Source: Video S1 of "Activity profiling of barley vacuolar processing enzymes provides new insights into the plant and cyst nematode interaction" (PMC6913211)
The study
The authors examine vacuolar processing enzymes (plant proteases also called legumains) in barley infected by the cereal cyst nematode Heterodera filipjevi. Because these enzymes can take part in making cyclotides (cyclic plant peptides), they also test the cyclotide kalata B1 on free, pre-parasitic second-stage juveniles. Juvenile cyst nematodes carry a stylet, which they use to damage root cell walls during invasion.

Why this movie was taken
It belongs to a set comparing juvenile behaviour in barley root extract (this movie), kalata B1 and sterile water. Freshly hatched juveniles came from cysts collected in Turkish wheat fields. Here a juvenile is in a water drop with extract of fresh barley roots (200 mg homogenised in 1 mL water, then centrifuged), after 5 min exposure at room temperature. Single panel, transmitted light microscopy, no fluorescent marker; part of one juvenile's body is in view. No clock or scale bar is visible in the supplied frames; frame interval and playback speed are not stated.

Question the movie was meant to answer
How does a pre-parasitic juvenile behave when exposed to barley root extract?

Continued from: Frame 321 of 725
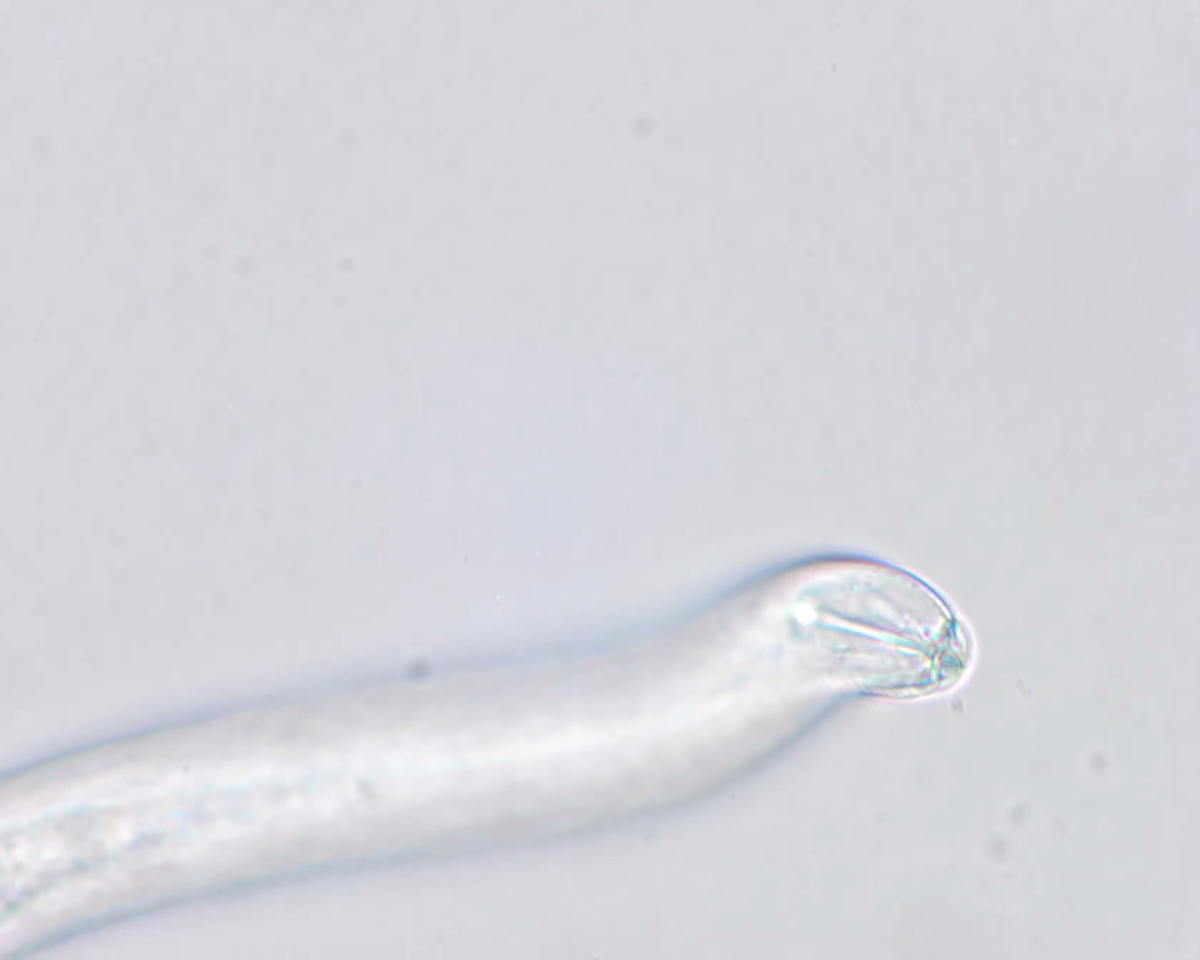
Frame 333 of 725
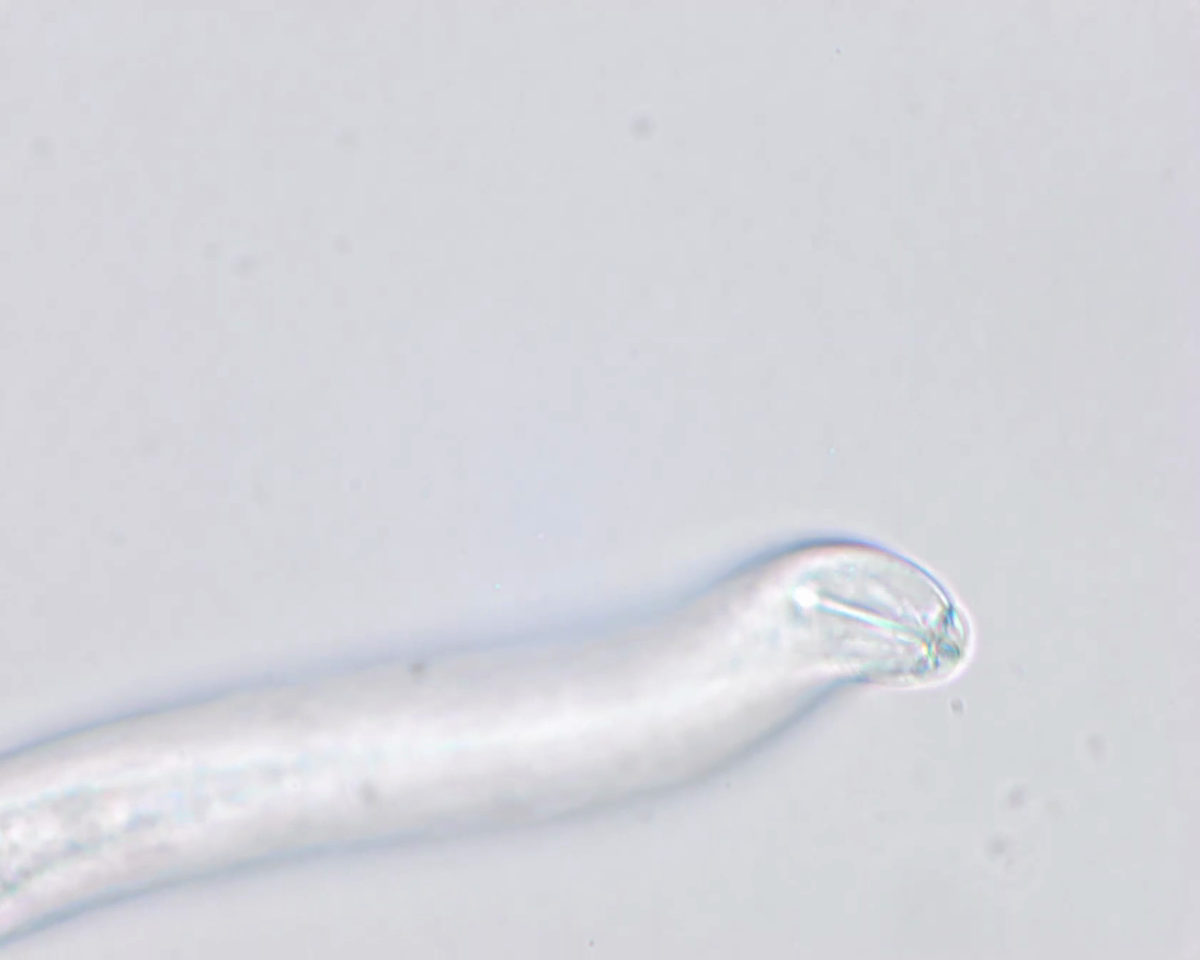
The juvenile makes another shallow stylet thrust of its continuing series and completes it within a few frames. The knobs advance toward the lips, and at their most forward position a fine point breaks the rounded outline of the mouth. By the end the knobs have returned to about their starting distance and the lips are smooth again. Forward knob movement coinciding with an exposed tip fits brief contraction of the protractors followed by elastic recoil, and is hard to explain by refocusing alone.

The gap since the previous stroke is somewhat longer than the usual 12 frames, so the rhythm is not perfectly even. The stroke covers only about a tenth of the stylet's length, so it is probably weak probing in open fluid, without a cell wall to strike.

The head, neck and body shift sideways with the suspended particles, so drift continues and the body-wall muscles show little response. No secretion is visible.

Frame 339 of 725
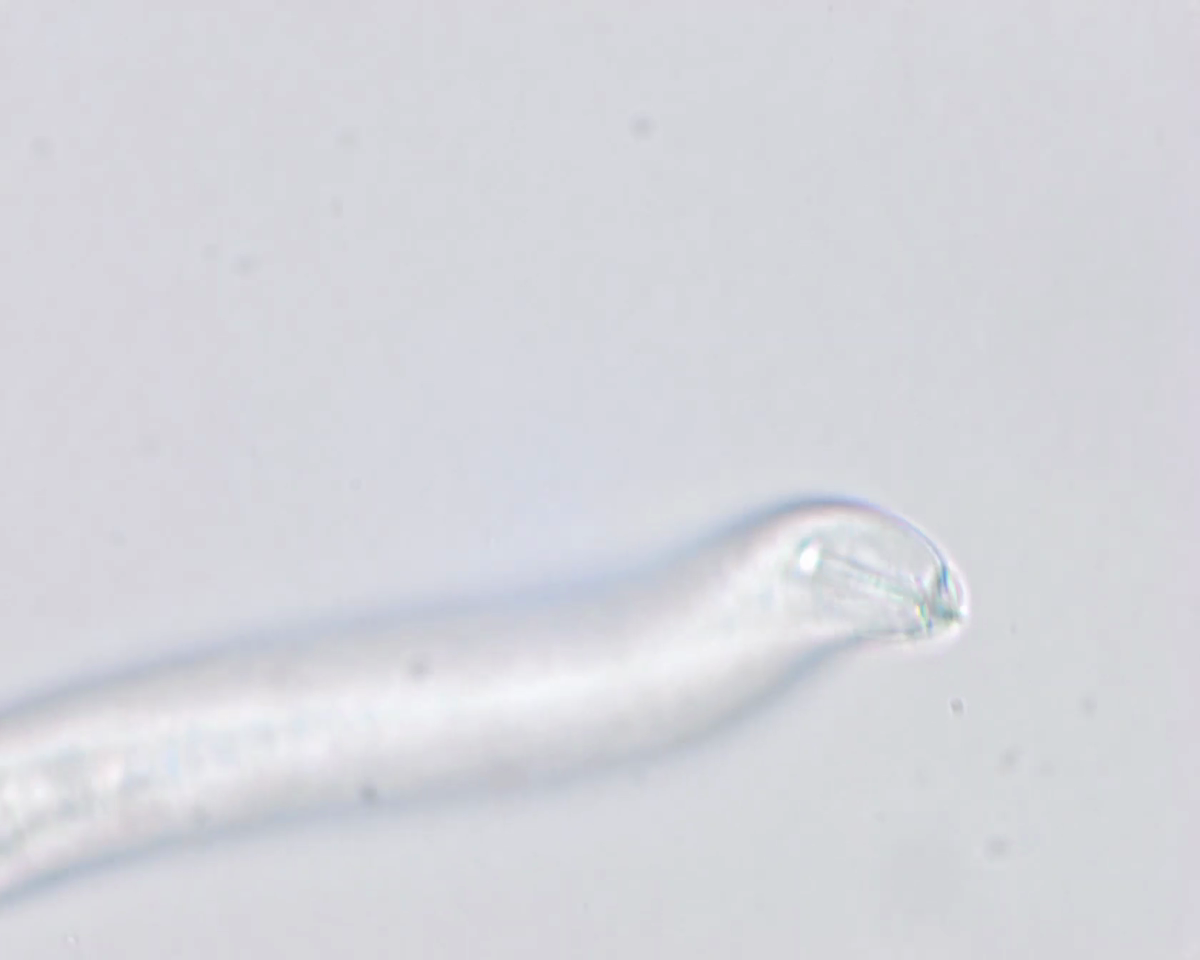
The juvenile starts the next stylet thrust of its rhythmic series, about 10 frames after the last peak. At first the lips stay rounded and the knobs lie back. By the end the knobs are closer to the front of the head by about a tenth of the stylet's length, and a fine dark point projects at the mouth. Motion blur softens the image midway, but knob advance and tip exposure agree, so the protractors have contracted again; recoil has not yet been seen.

The neck keeps its bend, and the whole visible body shifts sideways about as far as the suspended particles, faster than before, so this is drift or stage movement. The stroke goes ahead during this shift, so the displacement does not at once halt the thrusting. No secretion is visible.

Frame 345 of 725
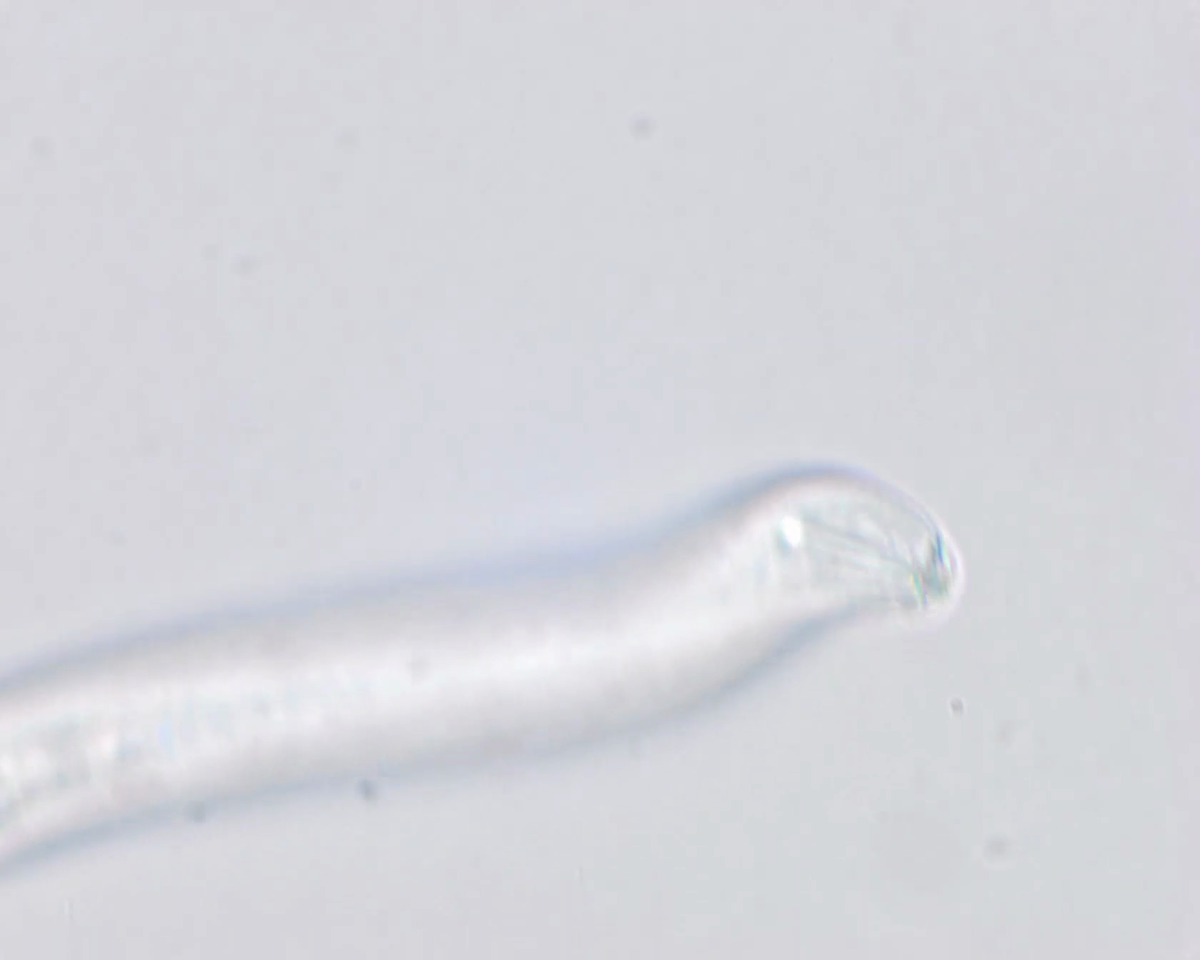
The juvenile completes this stylet stroke, so the forward move was followed by recoil as in the strokes before. The tip is still exposed and the knobs forward for the first frames. Then, between one distinct image and the next, the knobs slide back by a few percent of the stylet's length relative to the lips and the lip outline becomes rounded. A forward hold followed by withdrawal fits protractors that stay contracted briefly and then relax, letting stretched tissues pull the spear home. The image smears at the same step, so the retreat's size and speed are uncertain, but smearing alone would not readily explain knob retreat and tip loss together.

The head, neck and body shift sideways most during that step, and suspended particles move about as far, so this is probably stage movement rather than a body-wall contraction. The neck keeps its bend. No secretion is visible.

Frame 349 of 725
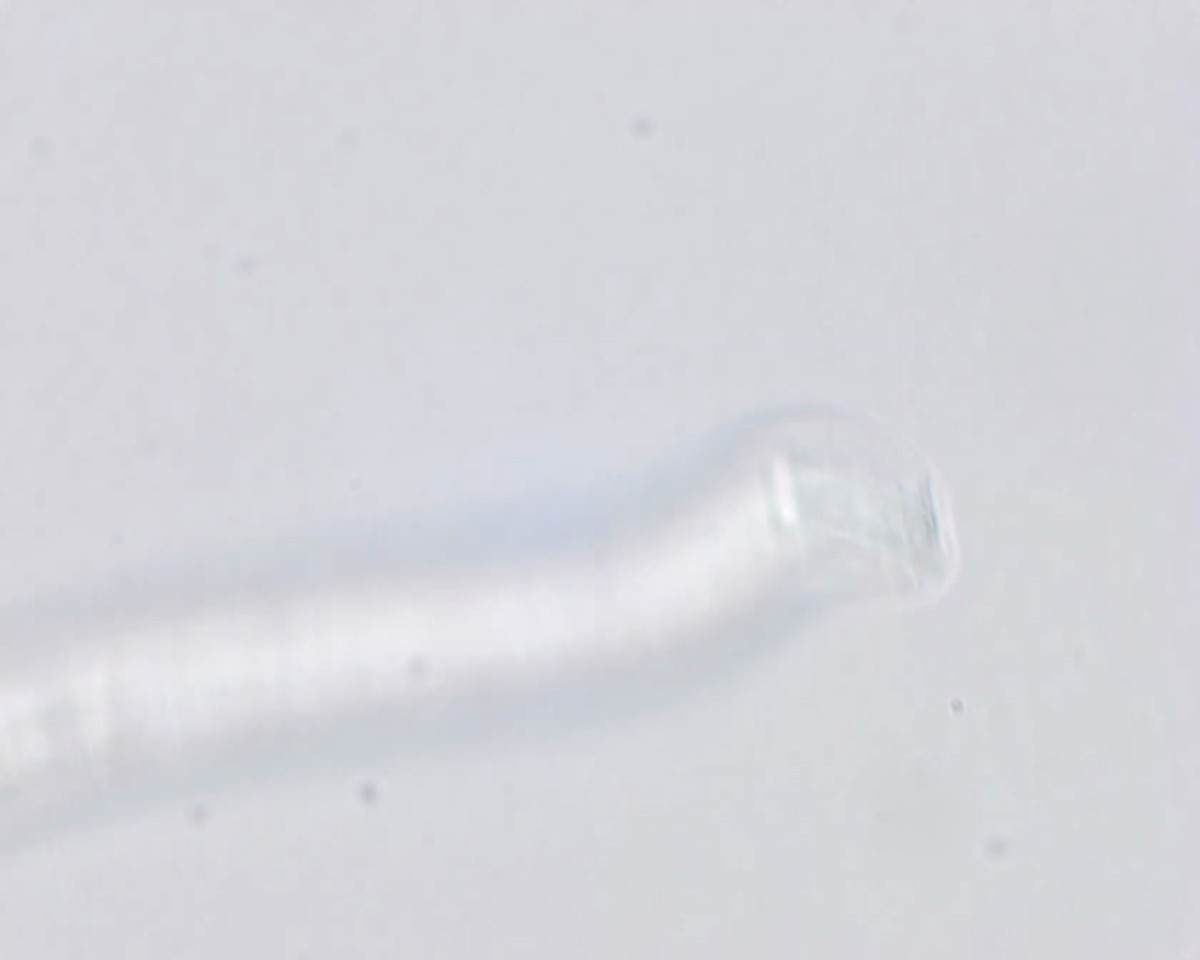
The juvenile is being displaced bodily, with no clear sign of muscular action of its own. The head, neck and visible trunk all shift sideways together by a similar amount, and the neck keeps its bend. The knobs and intestinal contents smear along the same direction, so the animal is moving quickly during the exposure. Faint suspended specks shift the same way by a similar distance, and the trunk blurs further, which fits a stage or focus adjustment. A local body-wall contraction, or a push from the unseen rear, should move the animal relative to those specks.

The knobs remain about as far behind the lips, and no exposed tip can be identified. The smearing would hide a stroke as shallow as the earlier ones, so whether the stylet rhythm continues through this moment is unresolved. No secretion is discernible.

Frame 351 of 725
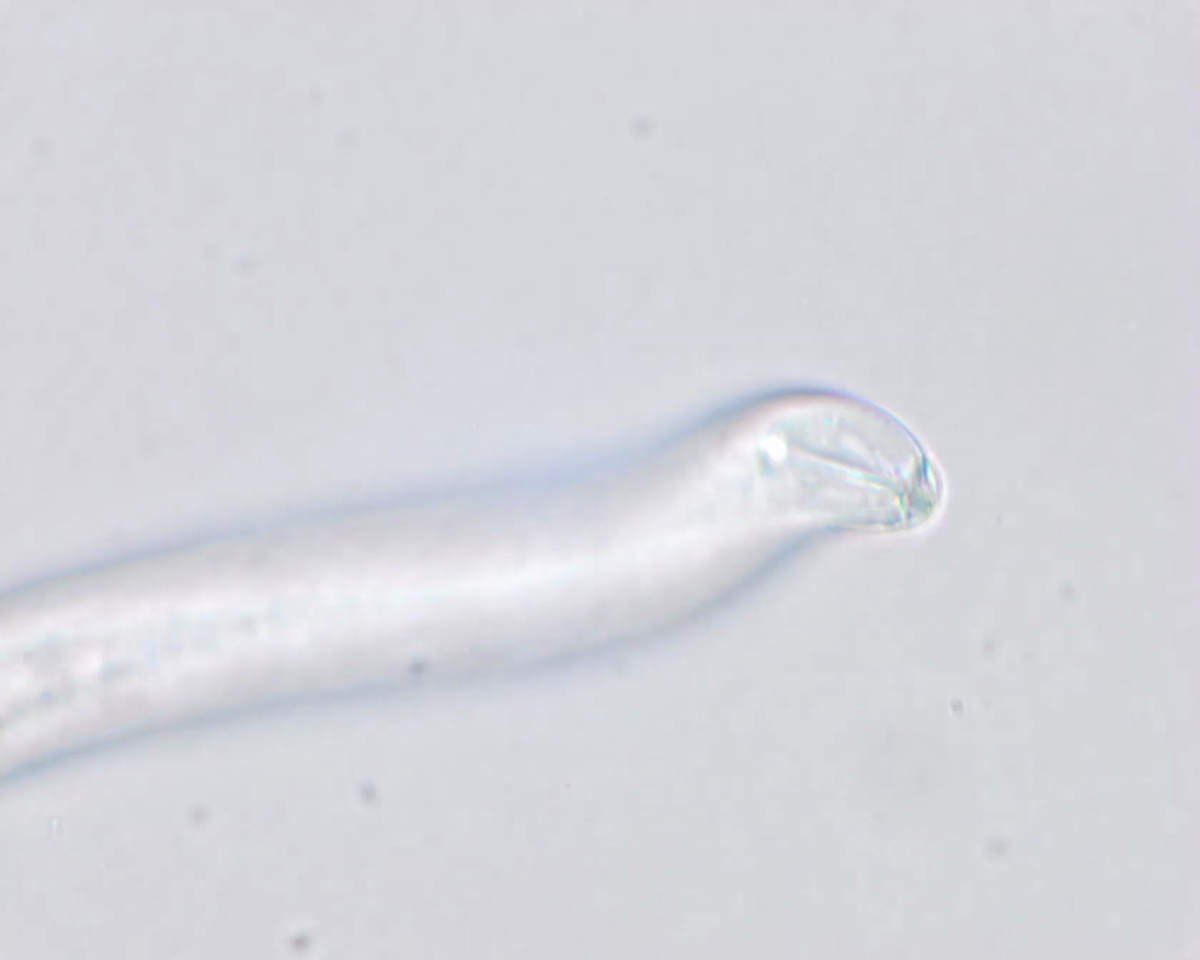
The juvenile comes through the displacement with its posture intact and shows no muscular response of its own. The head, neck and trunk all shift sideways again in the same direction, suspended specks shift with them by the same amount, and the neck keeps its bend. The smearing has gone, and the cuticle outline and intestinal granules sharpen. This is an operator moving the stage and adjusting focus, not a body-wall contraction or a push from the unseen rear.

The stylet can be read again: the bright knobs lie well behind the lips, the lip struts converge on the mouth, and the lip outline is smoothly rounded with no tip exposed. The protractors therefore appear relaxed at this moment, near the time when the next stroke of the 12-frame rhythm would fall due. One retracted image cannot show whether the rhythm has paused, and a stroke hidden by the smear cannot be excluded. No secretion is visible.

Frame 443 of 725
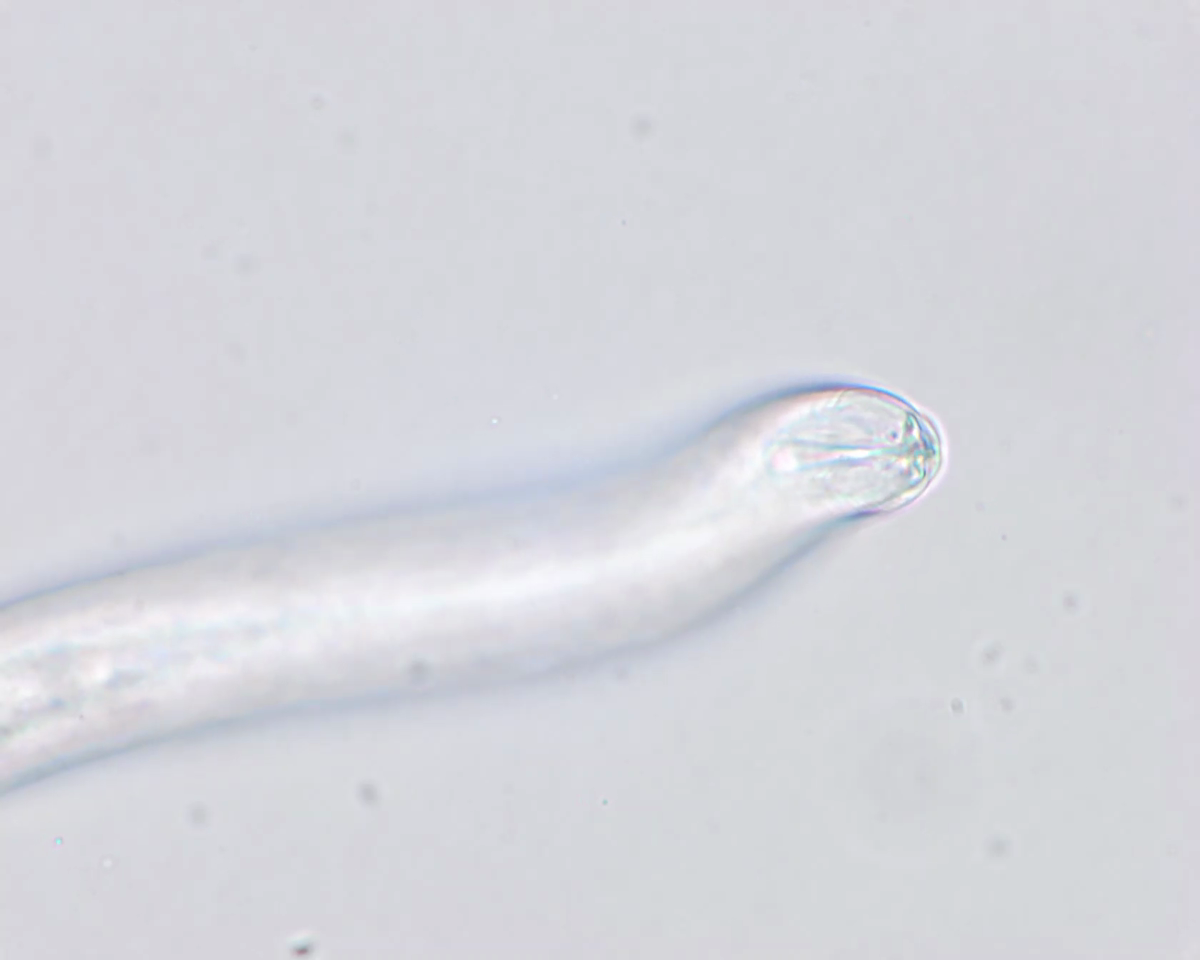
The juvenile's stylet rhythm stops for a while, returns as two thrusts, and then stops again. After the stage movement the knobs stay back for about 30 frames, some three missed strokes. The tip then pokes out briefly, and about eight frames later a stronger stroke carries the knobs forward by a tenth of the stylet's length and holds the tip out a little longer before it withdraws. After that the lips stay rounded to the end. The pause follows the disturbance closely, so the jolt may have inhibited the protractors, but a spontaneous break is equally possible.

Around the same time the head begins to straighten relative to the neck. The stylet's axis swings through roughly 20 degrees without reversal, while the trunk shifts only as much as the suspended specks. Drift or stage movement would not turn the head alone, so this is real local bending. The muscles on the inner side of the bend are probably relaxing, or those on the outer side contracting; elastic recoil of the pressurised neck could contribute. Later the knobs blur and come gradually nearer the lips as the head turns, which fits tilting rather than a thrust. No secretion is visible.

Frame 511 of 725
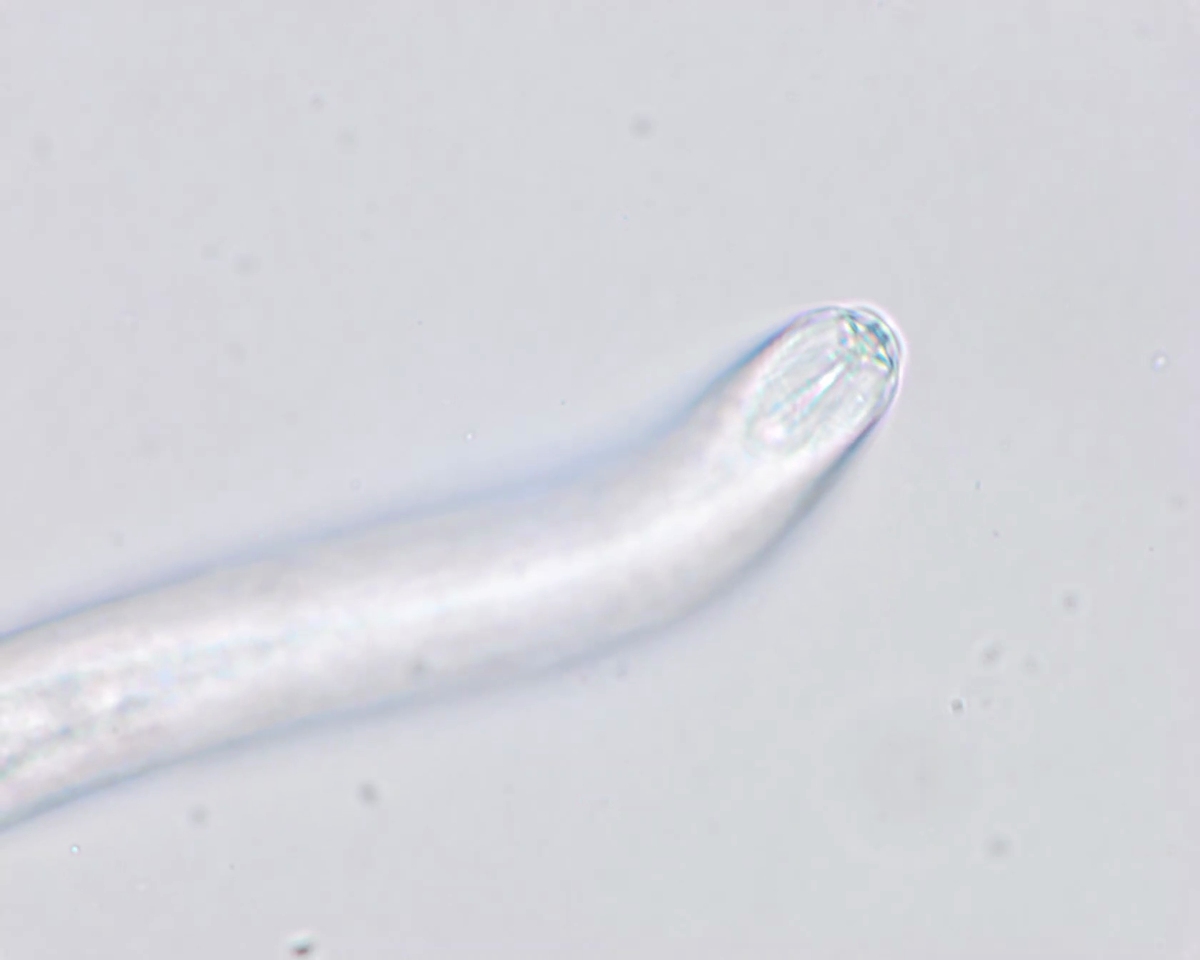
The juvenile keeps straightening its head, now through a much larger angle. The stylet's axis swings roughly 40 degrees, slowly at first and then steadily, without reversal. The head comes into line with the neck, so the former S-bend becomes a single smooth curve. Suspended specks stay in place and cannot account for this rotation. A sustained shift of tone between opposing neck muscles, with elastic recoil helping, would produce it. The trunk also tilts by about 4 degrees relative to the stationary specks, so the animal moves there too, perhaps from its unseen rear, but no wave of bending travels along the body. The size of the turn makes active reorientation more likely, although passive recoil is not excluded.

The lip struts, earlier seen converging edge-on, open into a star-like framework as the head tilts or rolls. The knobs appear only slightly nearer the lips, consistent with foreshortening. No exposed tip or secretion is clear, so the protractors probably remain relaxed while the head moves; at the earlier pace about five or six strokes would have fallen in this interval.

